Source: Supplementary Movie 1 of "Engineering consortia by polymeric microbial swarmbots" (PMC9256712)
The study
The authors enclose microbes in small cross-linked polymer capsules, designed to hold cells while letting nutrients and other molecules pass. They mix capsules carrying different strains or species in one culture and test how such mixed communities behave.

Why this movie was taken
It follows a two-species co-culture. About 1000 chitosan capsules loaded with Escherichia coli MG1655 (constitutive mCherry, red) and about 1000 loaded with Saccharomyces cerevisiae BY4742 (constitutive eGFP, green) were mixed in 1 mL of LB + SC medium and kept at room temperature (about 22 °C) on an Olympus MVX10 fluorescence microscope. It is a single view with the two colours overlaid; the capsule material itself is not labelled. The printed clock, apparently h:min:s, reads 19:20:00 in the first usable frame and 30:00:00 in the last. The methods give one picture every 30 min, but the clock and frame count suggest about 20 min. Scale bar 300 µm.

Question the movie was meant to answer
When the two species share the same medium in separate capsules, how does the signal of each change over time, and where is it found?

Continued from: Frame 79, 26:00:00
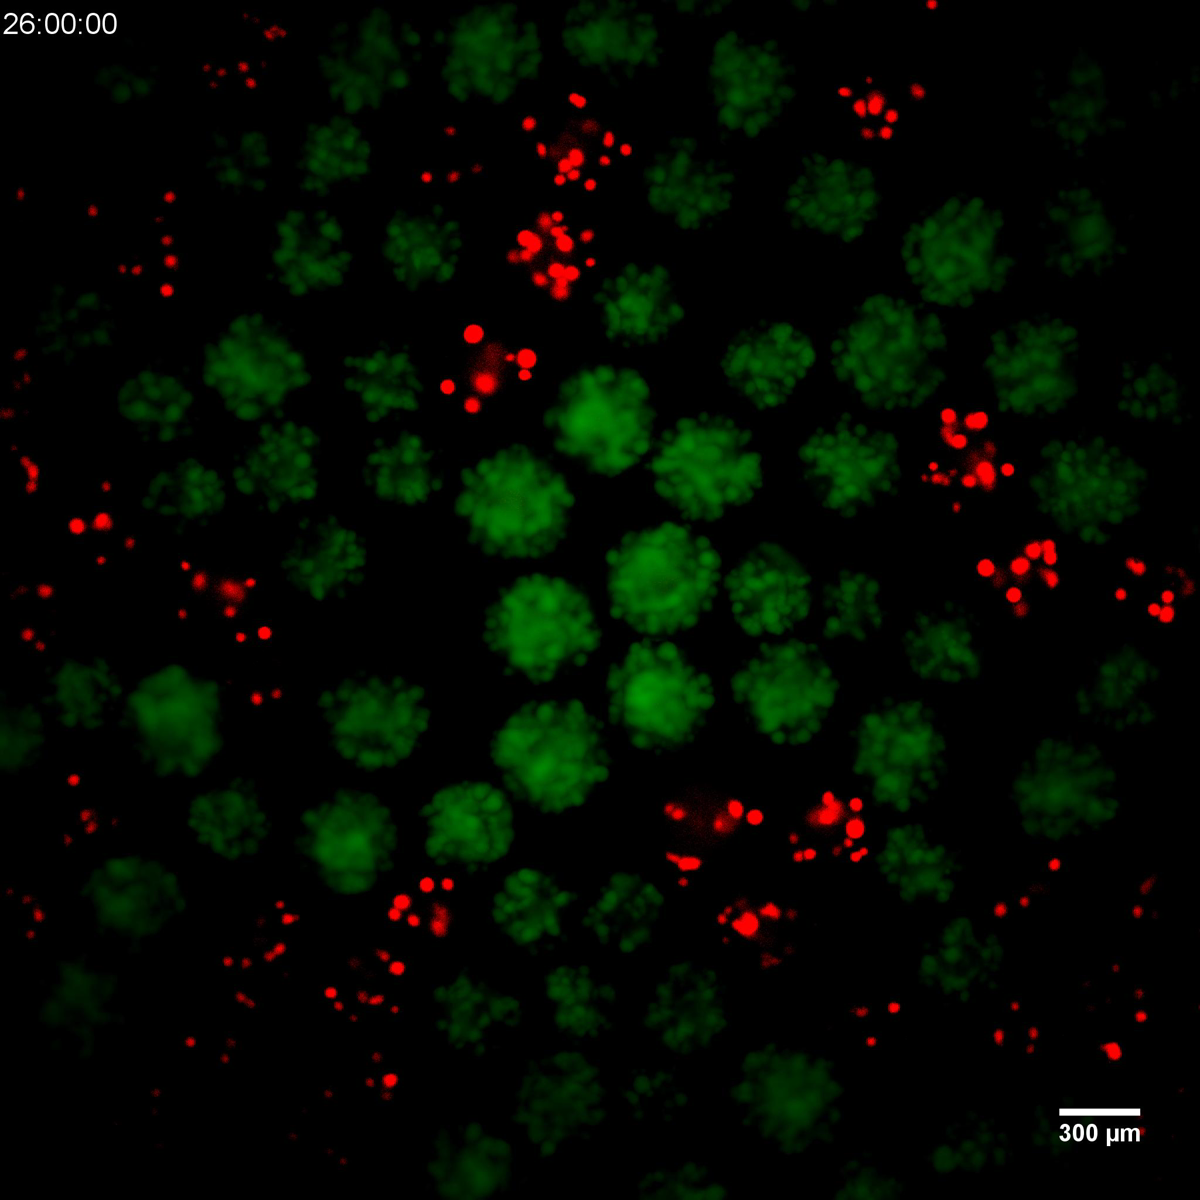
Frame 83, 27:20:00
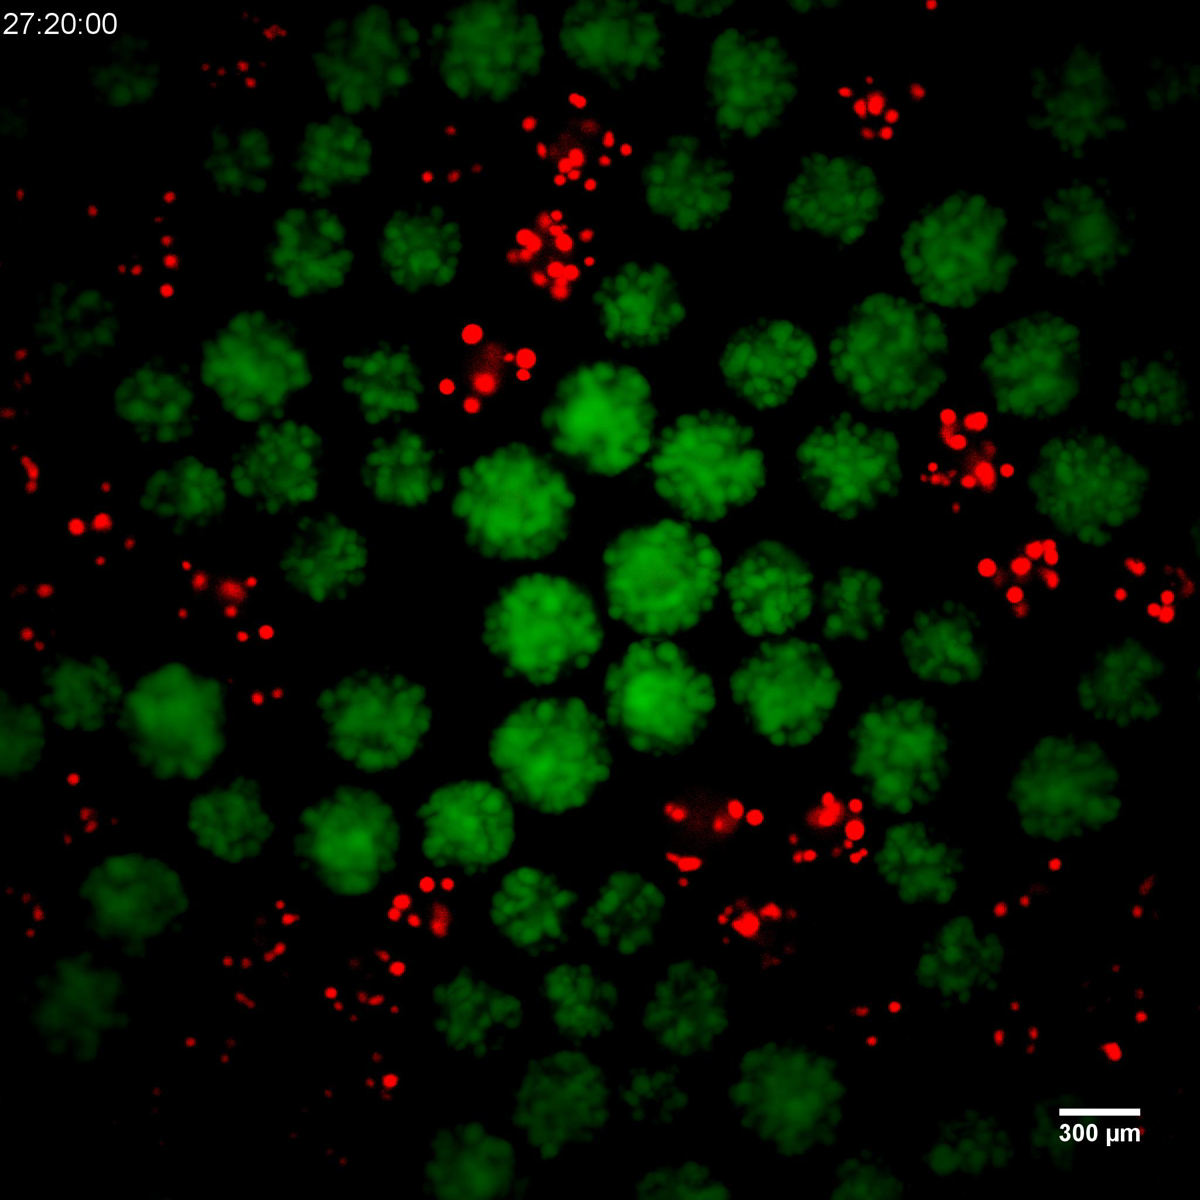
Yeast keeps growing in its capsules while E. coli adds little. Yeast eGFP rises about 70% across the field, and by nearly half even in the interiors of the packed central capsules; sparse peripheral patches barely visible before now resolve into clusters. At 22 °C yeast probably needs a few hours per doubling. The gain per frame, which is less affected by the detection limit than the fold rise, is growing at about that pace, with reporter build-up perhaps adding to it.

The fullest yeast masses widen again, to about 420–440 µm, and some neighbours nearly touch. Clusters near the rim move outward by about 7 µm and those nearer the centre by less, a spread of roughly 3%. The mass as a whole is therefore expanding, and brightening of dim rim cells is not the only cause of the larger outline. Crowded daughters are probably pushing outward and may stretch the polymer. The masses stay discrete, with no visible yeast spread through the broth.

Unsaturated mCherry colonies keep their size and gain only about 10% in 80 minutes. That interval would allow about one E. coli generation in fresh rich medium, so growth has slowed strongly; the small gain could be slow division or continued mCherry build-up. It is still unclear whether bacterial or yeast metabolism, or local crowding, caused it.

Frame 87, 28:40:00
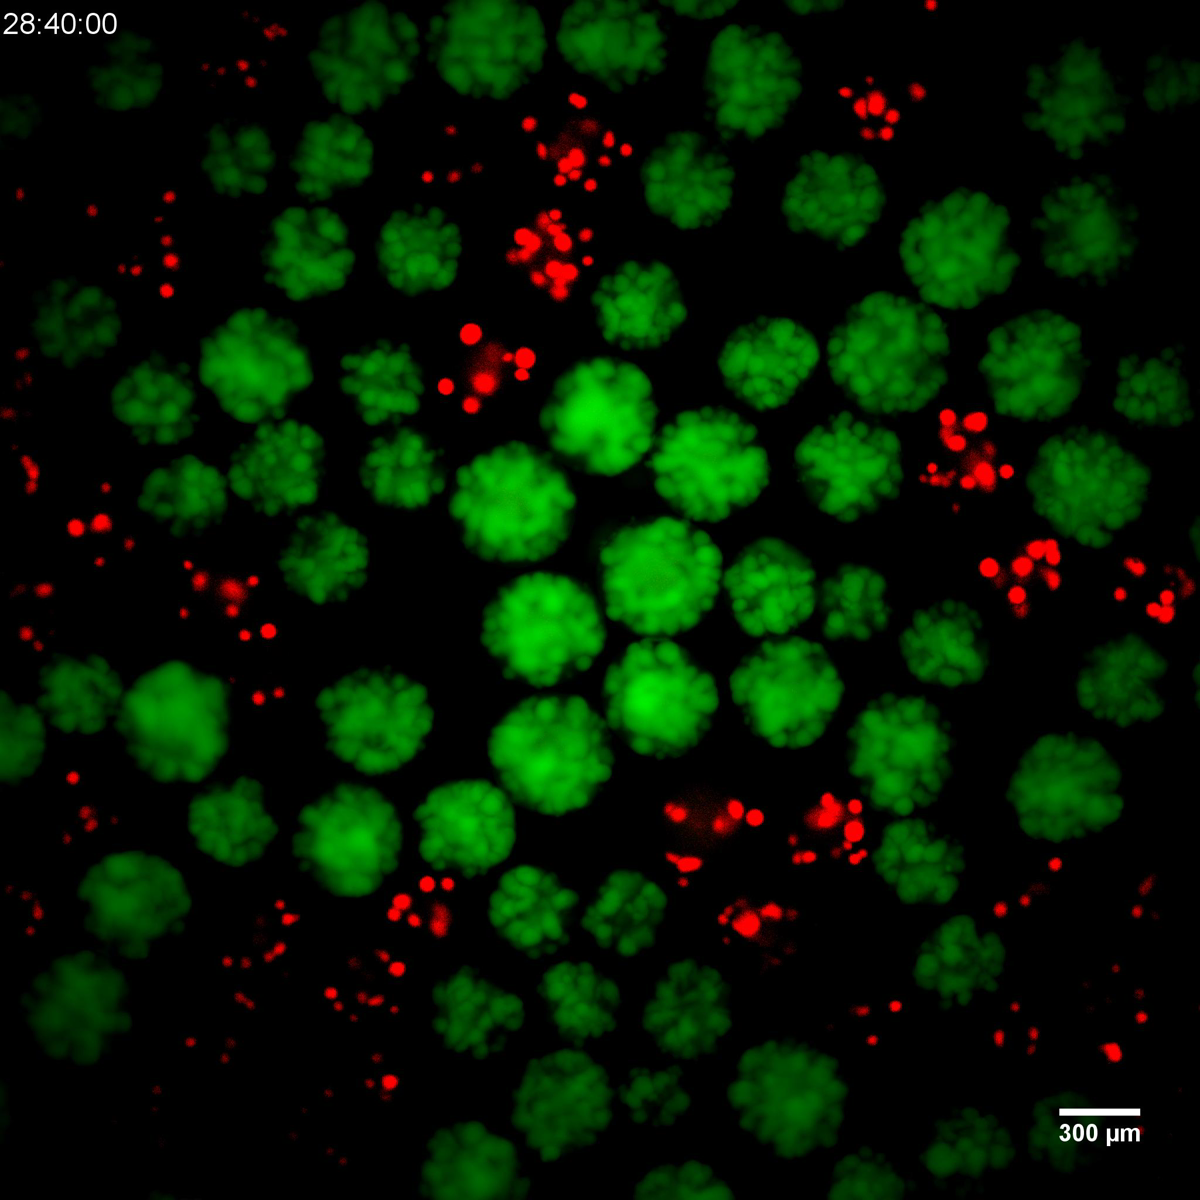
Yeast is still adding biomass in its capsules, while E. coli creeps up only slowly. eGFP rises by about half across the field and by about a third in the packed central masses, so even crowded yeast has not visibly exhausted its nutrients. The fullest masses now span about 440–460 µm. Their clusters move apart by about 3% in these 80 minutes, which would mean roughly 10% more volume, plausible for slow growth packed into a confined space. The interiors stay bright, giving no clear sign of a dead or oxygen-starved core, but widefield light from overlying cells could hide one. Fermentation could help sustain such dense growth.

Some neighbouring yeast masses now appear to touch without merging, as expected if polymer still confines them. Close neighbours also move apart by about 5 µm, so the swelling capsules are probably nudging one another. A faint eGFP haze appears beside the central mass at about 28:00–28:20; it could be escaped or out-of-focus yeast, or scattered light.

mCherry colonies hold their size and positions and gain about 8–9%, a slow increase that fits strongly slowed or nearly arrested bacteria with a long-lived reporter. There is no widespread loss suggesting lysis.

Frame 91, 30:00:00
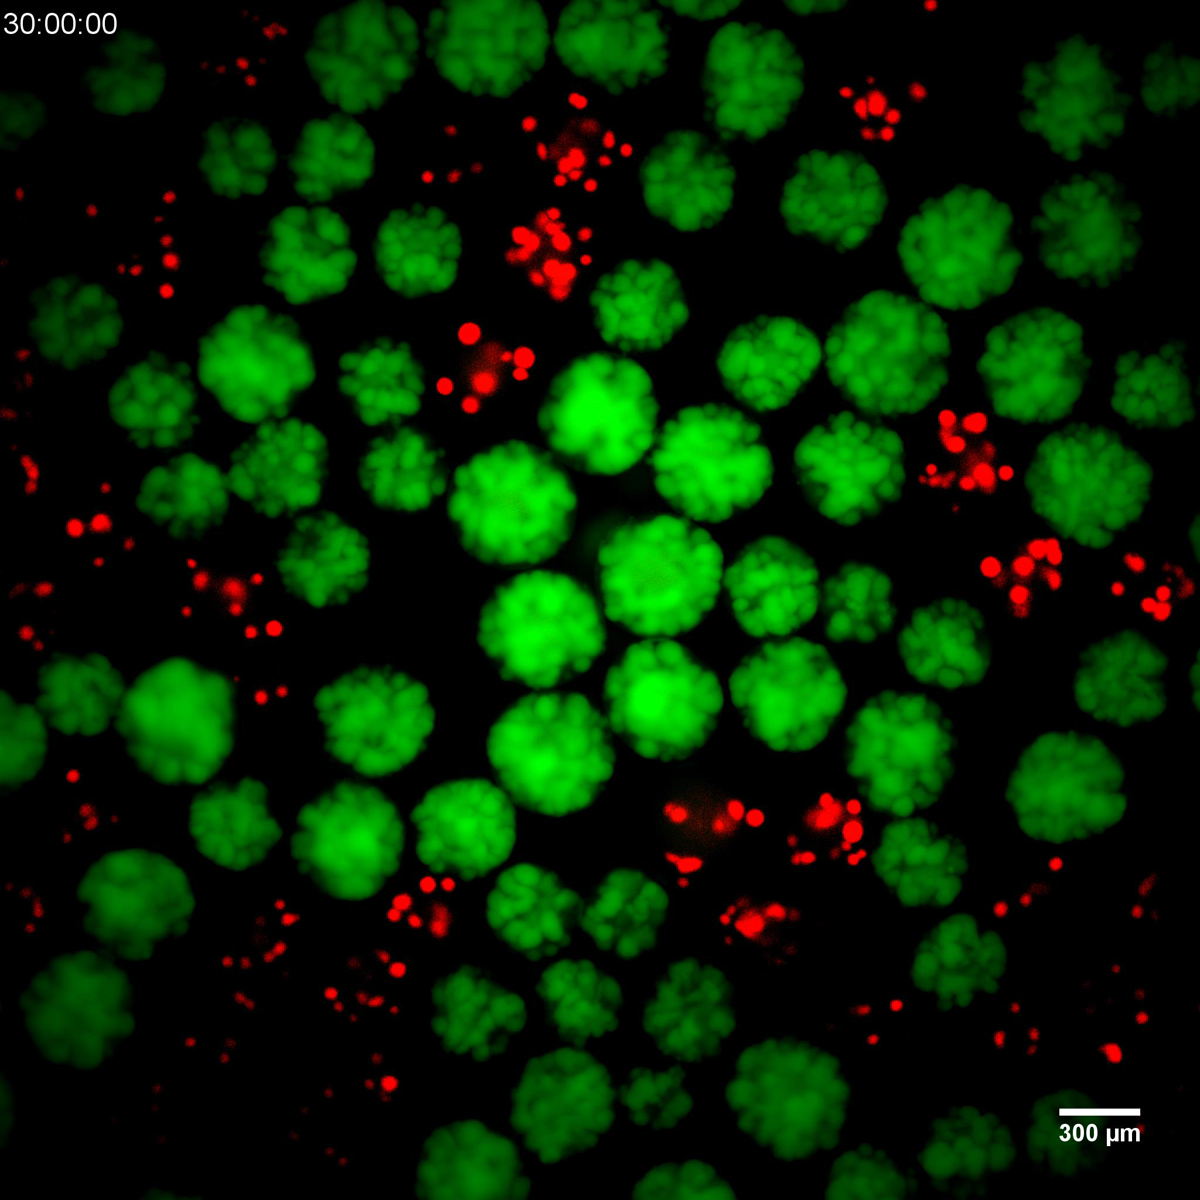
Yeast is still growing inside its capsules at the end of the movie, while E. coli continues its slow creep. eGFP climbs by about 40% across the field and the fullest masses reach about 460–480 µm, so yeast shows no stationary phase. It is slowing in relative terms, however: for about the last two hours the packed interiors have gained a nearly constant amount per frame rather than an accelerating one. Crowding or falling nutrients could cause this. Only small parts of the brightest cores are saturated, too little to explain it. Touching neighbours keep separate, rounded outlines and edge apart, as expected if the polymer still holds their cells.

The haze beside the central mass more than doubles in place. A round eGFP glow about 280 µm wide also becomes clear over one E. coli capsule, and a weak mCherry glow strengthens at the centres of a few yeast masses. A yeast capsule or E. coli lying out of focus could explain these, but optical spill-over or escaped cells cannot be excluded.

Unsaturated mCherry colonies gain about 8% and keep their size, so bacterial growth is strongly slowed, perhaps nearly arrested; death is not shown. Overall, the two species coexist in separate capsules, with E. coli slowing early and yeast continuing. Whether yeast caused that slowing, or E. coli would have slowed anyway, needs capsules of each species grown alone.

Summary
Two microbes share one medium from separate chitosan capsules, whose mesh should hold cells while nutrients and wastes pass. Constitutive mCherry and eGFP report mainly how much E. coli and yeast each capsule holds. At 19:20 both are sparse: E. coli as compact foci, probably microcolonies, and yeast as faint speckled patches. Faint mCherry foci can be detected from about 14:00 and yeast specks from about 17:00–18:00. Both gain strongly until 23:20, partly because more colonies cross the detection limit; unsaturated E. coli colonies still double between 22:00 and 23:20. E. coli then slows, gaining about 40–55% by 24:40 and only about 8–12% per 80 minutes from about 25:00, with stable colony size. This fits strongly slowed growth, or near-arrest with continued build-up of a long-lived reporter, without mass lysis; viability is not shown. Yeast keeps growing in capsules across the field. Its clusters, probably clonal, swell, merge and move outward until they nearly fill rounded masses up to about 460–480 µm wide by 30:00. Its gain becomes nearly linear in the packed interiors over the last two hours, but there is no stationary phase. Neighbouring masses touch and edge apart without fusing, as expected if the polymer confines them.

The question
The movie answers this partly. Both signals rise steeply at first. mCherry slows from about 23:20 to a gentle rise after about 25:00, roughly 30% over the last four hours, while eGFP rises more than threefold in the same time. The species' distinct colonies stay in separate patches, with mCherry in a few compact foci and eGFP in broad, filling masses. Several limits remain. Early brightening mixes growth with reporter build-up and the detection limit, the brightest E. coli colonies saturate, and an apparent focus shift between 24:40 and 25:00 adds a step that is not growth. The capsules are unlabelled, dispersed cells could be too dim to see, and weak glows of each reporter appear late over the other species' capsules, so complete retention is not proven. Without single-species controls, the cause of the E. coli slowing is unknown.

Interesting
First, E. coli slows while its colonies still occupy little of the capsule area. A shared chemical limit, such as acid, oxygen or a depleted nutrient, could act before space runs out. I am confident of the slowing, but not of the cause. Single-species capsules, pH and oxygen measurements, and medium replacement at about 24:40 would test it.

Second, yeast masses really expand. From 26:00 their internal clusters move apart by about 3% per 80 minutes, while distances between E. coli colonies change by less than 1% from 25:20 to the end. Confidence that the yeast mass spreads is fairly high; whether the polymer stretches or yeast fills slack space or grows out is open. Labelled chitosan would separate these.

Third, faint eGFP haze appears late between central yeast masses (from about 28:00) and over one E. coli capsule, and weak mCherry appears at the centres of a few yeast masses. These could be out-of-focus capsules, escaped cells or optical spill-over. Confidence is low. Confocal stacks and plating the surrounding medium would tell.

